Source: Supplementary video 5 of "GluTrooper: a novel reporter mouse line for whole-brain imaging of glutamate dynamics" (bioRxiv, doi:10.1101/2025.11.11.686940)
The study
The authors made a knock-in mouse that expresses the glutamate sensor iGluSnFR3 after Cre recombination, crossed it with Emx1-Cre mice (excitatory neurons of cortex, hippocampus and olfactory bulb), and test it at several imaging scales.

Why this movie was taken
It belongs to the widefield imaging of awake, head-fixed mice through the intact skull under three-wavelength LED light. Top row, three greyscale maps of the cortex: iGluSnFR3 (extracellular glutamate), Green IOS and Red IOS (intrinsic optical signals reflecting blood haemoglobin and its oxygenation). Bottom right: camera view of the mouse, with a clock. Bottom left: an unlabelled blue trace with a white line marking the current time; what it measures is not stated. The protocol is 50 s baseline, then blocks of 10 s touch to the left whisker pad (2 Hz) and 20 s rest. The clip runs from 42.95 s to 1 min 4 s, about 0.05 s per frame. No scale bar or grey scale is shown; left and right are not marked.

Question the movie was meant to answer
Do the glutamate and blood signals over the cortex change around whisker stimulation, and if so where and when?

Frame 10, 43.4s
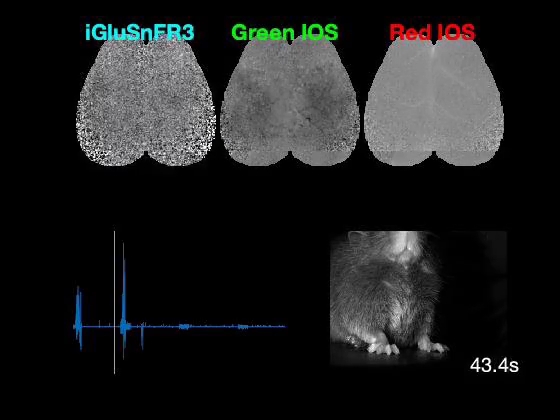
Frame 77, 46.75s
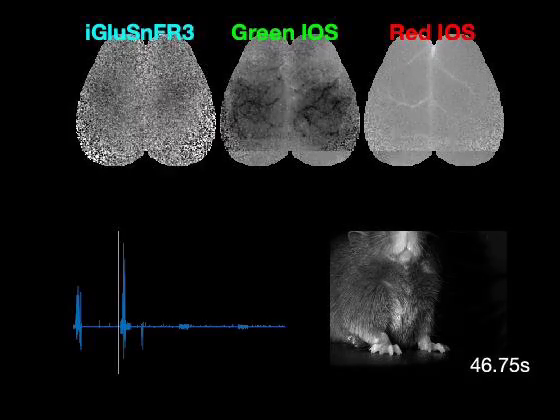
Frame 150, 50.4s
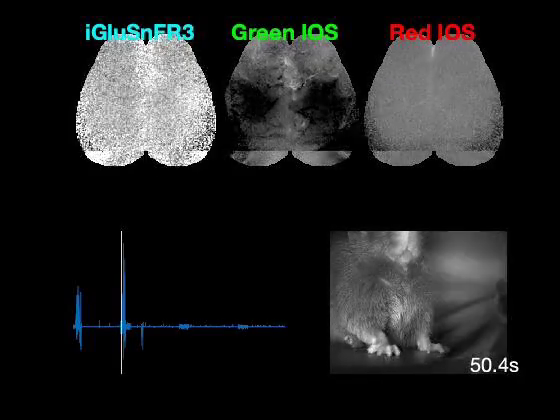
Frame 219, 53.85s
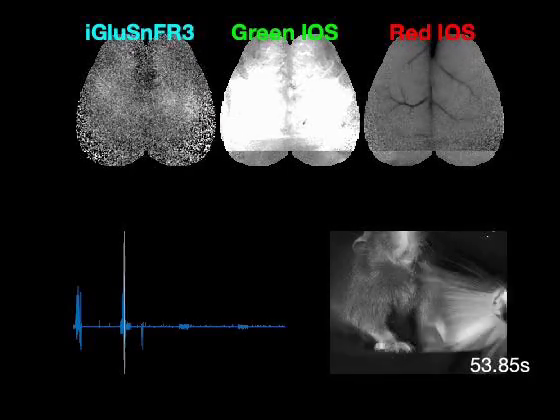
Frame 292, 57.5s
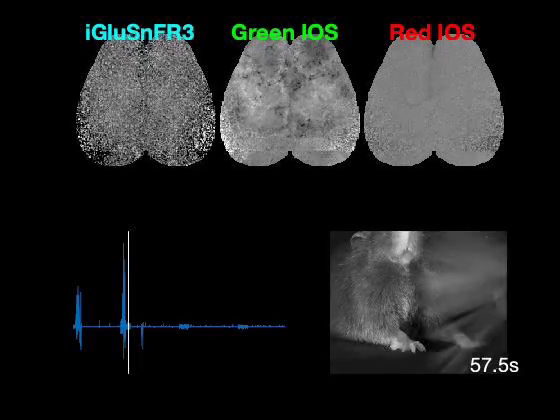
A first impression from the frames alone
Frontal and central blood volume swing in opposite directions across a fixed, sharp border. Seen: before touch (about 47.75 to 50.15 s) frontolateral cortex is bright in Green IOS while the central block behind it is very dark, with an abrupt anterior edge on both sides. During the surge the pattern reverses at roughly the same edge: by about 53 to 55 s central cortex is saturated while parts of frontolateral cortex are already grey to dark. Known: arterial territories and functional borders (motor versus somatosensory) can both confine blood changes. Inference: the cortex may have a frontal-versus-sensory vascular mode, set by alternating neural drive or by redistribution between arterial beds. The notes describe each phase but not the shared border or the reversal of sign.

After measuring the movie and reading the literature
Front and middle cortex oppose only before touch
In one event in one still mouse, the front sides of the cortex filled with oxygenated blood about a second after a local glutamate burst while the middle was already losing blood signal, but during touch almost the whole cortex rose together, so the two regions are not a see-saw in this clip.

What could not be tested comes first. There is one usable clip of one mouse with one touch block, no raw data and no second IOS movie (Videos 3, 4 and 6 opened). Cause and mechanism are therefore inferred.

Seen: before touch, the frontolateral patches brightened in Green IOS (right 128 to 200, left 125 to 168) while central cortex fell from about 93 to 16, with raw r = -0.65. The changes were not simultaneous: central began at 44.6-44.9 s and frontolateral at 47.55-47.95 s. After touch the dark central block returned without a bright front, and r became +0.53. Opposition thus appears in one of two rest periods.

The claimed reversal during touch is largely absent. Frontomedial cortex rose in step with central cortex (r = 0.98) to 237. The far frontolateral patches rose, then fell somewhat below their start. At 54.2-56 s 88% of frontal pixels were above baseline and 7% below. Clipping of central cortex over about frames 184-260 exaggerates the contrast. The border holds still on the right (y 79-82 in all 11 windows) but shifts on the left.

The pre-touch frontal rise followed a local glutamate burst at 47.1 s. The two maps agree at r = 0.91; glutamate leads the rate of blood rise by 0.8-0.9 s in four of four frontolateral ROIs, p 0.010-0.030 uncorrected, and the burst survives removal of simultaneous Green and Red. The mouse was still. A local blood response to local activity is the simplest account (about 60%).

Evidence against it is real. Only one of two frontolateral glutamate peaks was followed by a rise, and the lag test fails in four of four frontolateral ROIs after touch. Green and Red explain 57% of the right frontal glutamate trace, so blood contamination remains. Red rose briefly before it fell. Central glutamate did not predict central blood before touch.

A fixed antagonistic mode is not supported, because sign and strength change by epoch. Blood stolen by one bed from another fits poorly with the 3 s head start of the central fall, but is not excluded.

The source paper plots S1 in this experiment (Fig. 4); Figs 5 and 6 show spreading depolarization, and the text does not mention the event. The nearest opened paper, PMC10592480, already describes resting anterior-lateral frontal fluctuations decorrelated from posterior cortex, in calcium and haemoglobin. PMC6893036 gives the limb-versus-frontal contrast in locomotion. What is left is one glutamate example. The full unsaturated recordings of the five mice should show whether frontal bursts reliably precede a local blood rise.

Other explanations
1) Display, optical or correction artefact, about 15%. For: clipping, unpublished haemodynamic correction, Green-glutamate crosstalk as above. Against: unsaturated pre-touch time course, later Red fall, burst survives regression.
2) Fixed frontal-versus-sensory vascular mode, about 10%. For: PC1 before touch resembles late PC1 (r = 0.87), right edge constant. Against: late PC1 nearly single-signed, pre/post PC1 r = -0.28, frontolateral-central r of -0.65, about 0 and +0.53 by epoch.
3) Redistribution between arterial beds, about 10%. For: opposite signs. Against: central fell 3 s before frontal rose; frontomedial rises with central; no antiphase after touch. No flow or artery map, so not excluded.
4) None of these, about 5%.

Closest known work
Nearest: PMC10592480 (opened; Shahsavarani 2023). Awake mouse, wide-field calcium and haemoglobin: anterior lateral frontal cortex fluctuates strongly at rest and decorrelates from posterior cortex, in HbT too, with a 1.5 s lag used. Differs: calcium, decorrelation over many epochs. Left as new: one glutamate example with opposed signs.
PMC6893036 (opened; Zhang 2019): locomotion raises blood volume in limb cortex, with no change or a small decrease in frontal cortex. Same regional contrast as the surge; differs in being locomotion without touch. Huo 2014, cited there, not opened.
PMC4922613 (abstract only): local plus global haemodynamic components.

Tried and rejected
Per-epoch PCA and seed maps: no stable antagonistic mode; antiphase after global-signal removal (-0.95 before touch, -0.41 late) is partly forced, and post-touch it is +0.65. Post-touch PCA is noisy (PC1 33%). Raw level lag near 2.1 s replaced by rate-of-rise; circular shifts (0 of 97 reached it) replaced by a phase-randomised null, which is less flattering. Two posterior/central ROIs on the left pass the post-touch lag test (p 0.017, 0.035), so such p-values occur elsewhere too. Left edge detection unstable. Touch light floods iGluSnFR3 from 49.8 to 60 s, so that period was not tested. A check failed on import.

